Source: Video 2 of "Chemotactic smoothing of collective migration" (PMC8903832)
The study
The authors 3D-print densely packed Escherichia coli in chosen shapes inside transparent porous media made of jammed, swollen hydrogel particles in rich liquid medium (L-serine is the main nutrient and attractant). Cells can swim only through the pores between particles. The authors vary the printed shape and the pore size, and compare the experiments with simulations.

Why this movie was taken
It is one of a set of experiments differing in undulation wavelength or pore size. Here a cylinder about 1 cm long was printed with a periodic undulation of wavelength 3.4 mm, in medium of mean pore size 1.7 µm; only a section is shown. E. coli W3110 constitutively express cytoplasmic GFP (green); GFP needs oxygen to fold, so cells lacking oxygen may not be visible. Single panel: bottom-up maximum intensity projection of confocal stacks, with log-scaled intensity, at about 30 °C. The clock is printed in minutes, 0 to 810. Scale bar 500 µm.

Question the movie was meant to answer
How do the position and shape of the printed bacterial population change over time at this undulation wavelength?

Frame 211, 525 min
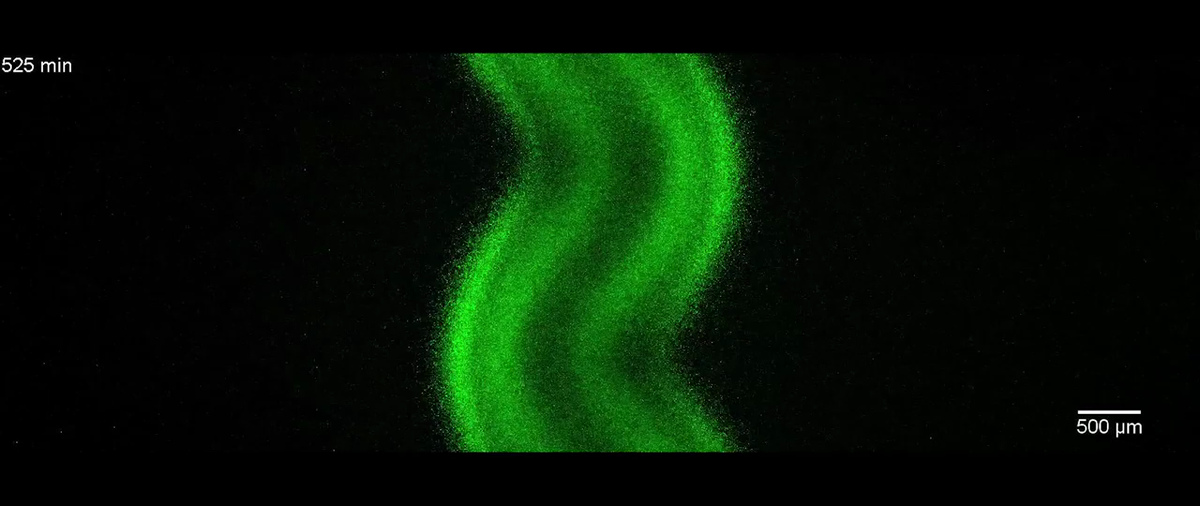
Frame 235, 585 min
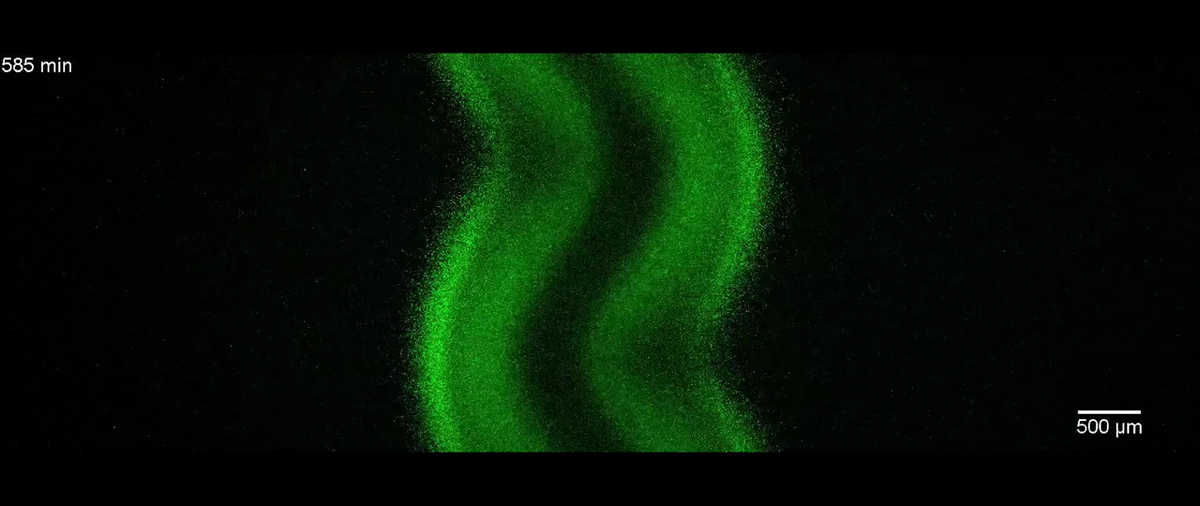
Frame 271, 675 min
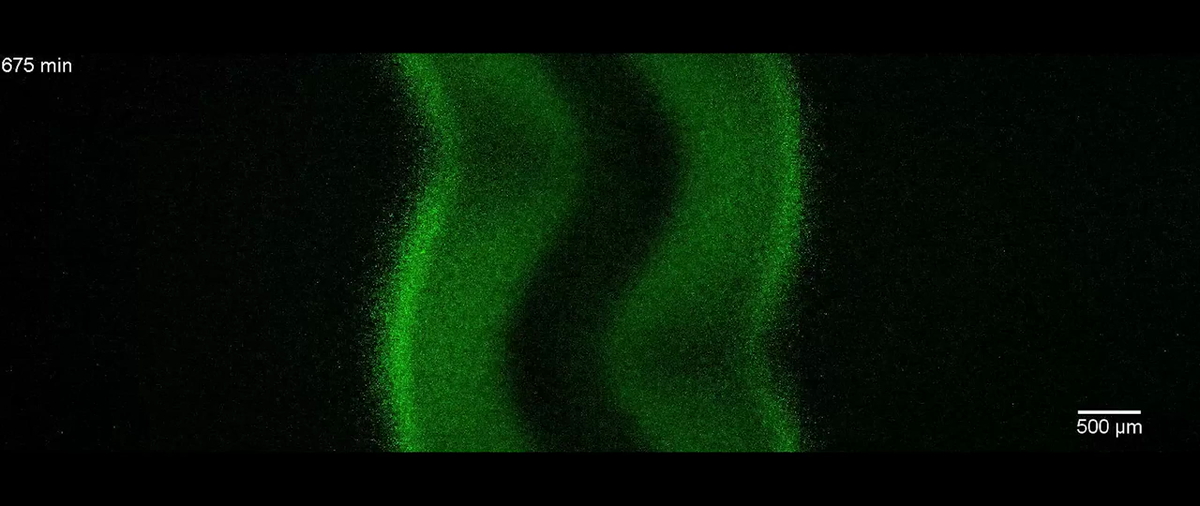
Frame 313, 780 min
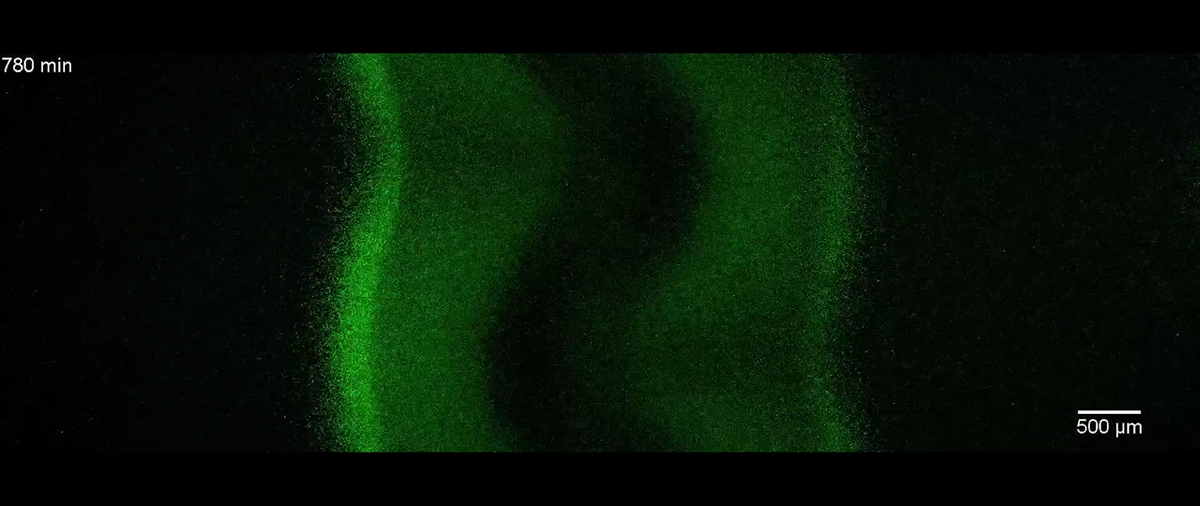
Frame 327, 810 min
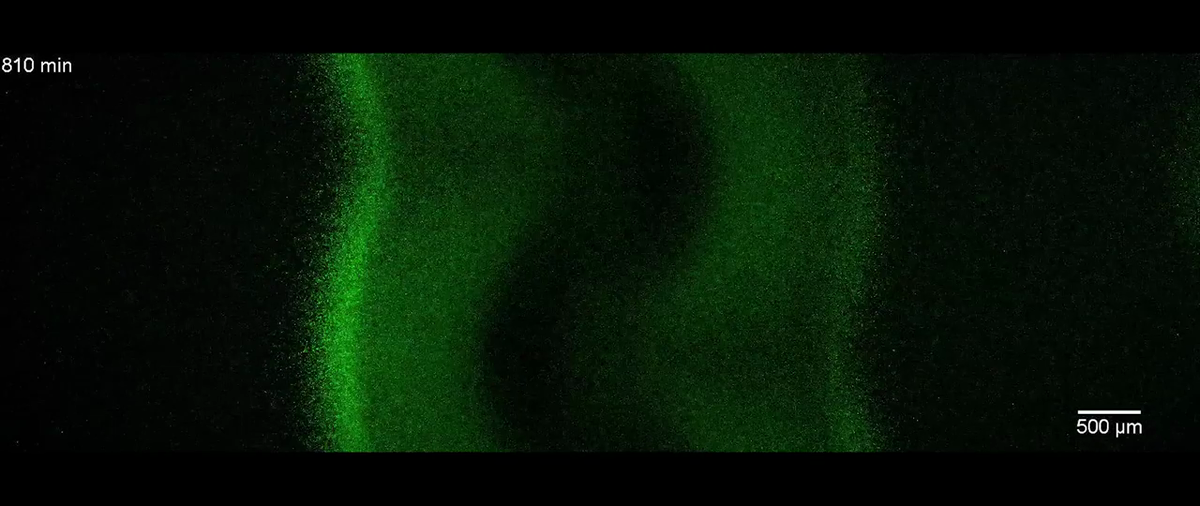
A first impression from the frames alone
Dark core breaks into two crest-side pockets, so its undulation grows while the fronts flatten. At 600-645 min the lane is an evenly dark S. From about 675 min its darkest parts lie only on the crest side, against the rear border of each crest's trailing band. The rest of the lane and the inflection between bends carry faint haze. By 780-810 min the two darkest pockets are about 1.1 mm apart across the migration axis (rough estimate), against about 0.7 mm for the printed centreline. The rear pattern is thus exaggerated while the leading edge smooths. Cells from the dim trough-side trailing zone may be diffusing back into the lane. Alternatively, cells behind the crests are stripped out or darkened more completely, or GFP matures again where oxygen returns.

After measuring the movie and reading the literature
Two dark pockets beside a lingering faint strip
The dark centre left by outward-swimming bacteria ends up with one blackest pocket at each of its two bends, because a faint glow stays near the print axis while the dark lane widens past it; the core's wave does not grow and the glow does not increase, and its cause is untested.

What is untested comes first: no raw z-stacks or cell stains are available, so the cause of the pattern below is inferred from one movie with two bends, plus one partly similar movie.

After the printed bacteria swim outward, the middle goes dark. The first reader saw the darkest parts end up behind the two crests, and proposed that the core's wave is exaggerated, perhaps because cells diffuse back or GFP matures again.

The pockets are there at 2 of 2 bends. By the end they match the ground outside (about 10 grey levels) while haze near the axis stays near 20. The darkest points are about 1.06 mm apart, against 0.72 mm in the print.

The growing wave is not supported. The dark lane's own borders lose amplitude, from about 0.62 mm to 0.56 and 0.48 mm, more slowly than the leading fronts. The darkest points separate because the lane widens past the haze.

Nor does the haze grow: in 3 of 3 places it falls slowly once background is subtracted, to a higher floor than the pockets. Return of cells or renewed GFP maturation predicts a rise, though continuing loss could hide a small one.

Its shape gives mixed evidence. At both bends the haze's crest-side edge is nearly upright although the lane border follows the print, and Video 1 has a straight strip on its axis in 405 of 405 rows. That suits light from the part of the population that spread up or down, laid over the lane by the maximum projection. Against this, between the bends of Video 2 the strip's right flank appears in only 11-13 of 74 rows, and late in the movie distance from the printed line, signed towards the crest, describes the lane better than a straight strip does alone (R2 0.77 against 0.51); with border glow added, the straight strip does better (0.86 against 0.77). I put projection at about 40%, stay-behind cells that keep some fluorescence at about 37%, blur at about 10%. Optical causes together are only slightly more likely than not, which is why I file it as an artefact, with low confidence.

The source paper says inner cells stay and darken, but I found no mention of haze or pockets. Fig. 1D hides the core; the simulations darken the other, trough side; each condition is one sample. Interest is low until depth-resolved data are examined.

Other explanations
1. Lasting fluorescence in cells that stay behind (about 37%). For: near-static position; slow fall to a higher floor; the concave-to-convex description fits the lane well, R2 0.77 overall and 0.89-0.94 at bends late; the paper says inner cells stay and darken. Against: edges do not follow the print at the bends or in Video 1; the crest-side sites that were brightest (saturated near frames 97-139) end darkest. The texture test (r 0.07-0.08 in haze, 0.04-0.12 outside, 0.16-0.26 in trailing bands) does not decide: signal is low and video is compressed.
2. Blur from the neighbouring bands (about 10%). For: adding border distance improves every fit. Against: border distance alone explains only 0.16-0.20 and Video 1's strip is an isolated peak.
3. Cells diffusing back (about 5%). Against: haze rises in 0 of 3 boxes; its crest-side edge moves only about 12-17 px in 130 min. Loss of signal could mask some return.
4. GFP maturing again (about 5%). Against: rise in 0 of 3 boxes.
5. Rising background or display scaling alone (about 3%). Background rises, but haze exceeds it at the same time points.

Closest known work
PMC8903832 (source, opened) is nearest: same experiment, reports that the inner population stays and loses fluorescence. Left over as not described there: the slower, incomplete fading near the axis and the two crest-side pockets, in one movie, with a strip in a second. PMC12873837 (opened, keyword passages only): same hydrogel approach, E. coli fronts in capillaries, z-integrated signal; nothing on a curved dark core in the passages read. PMC6037777 and PMC10623331 (not opened, abstracts only): GFP signal is limited by oxygen in dense populations; no migrating fronts. Bhattacharjee et al. 2021, cited by the source for the fading inner cells, was not found by search and not read; it may describe residual signal.

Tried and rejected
First row choice was captured by the scale bar, redone in a check. Lane values before about frame 246 in a check escaped the lane and were not used. Concave-side shift in Video 1 failed the shift check. Texture persistence was inconclusive. My first reading, a clean straight strip throughout Video 2, was narrowed after a check: supported at the two bends and in Video 1, not between the bends. Paper searches found no account of the pattern.

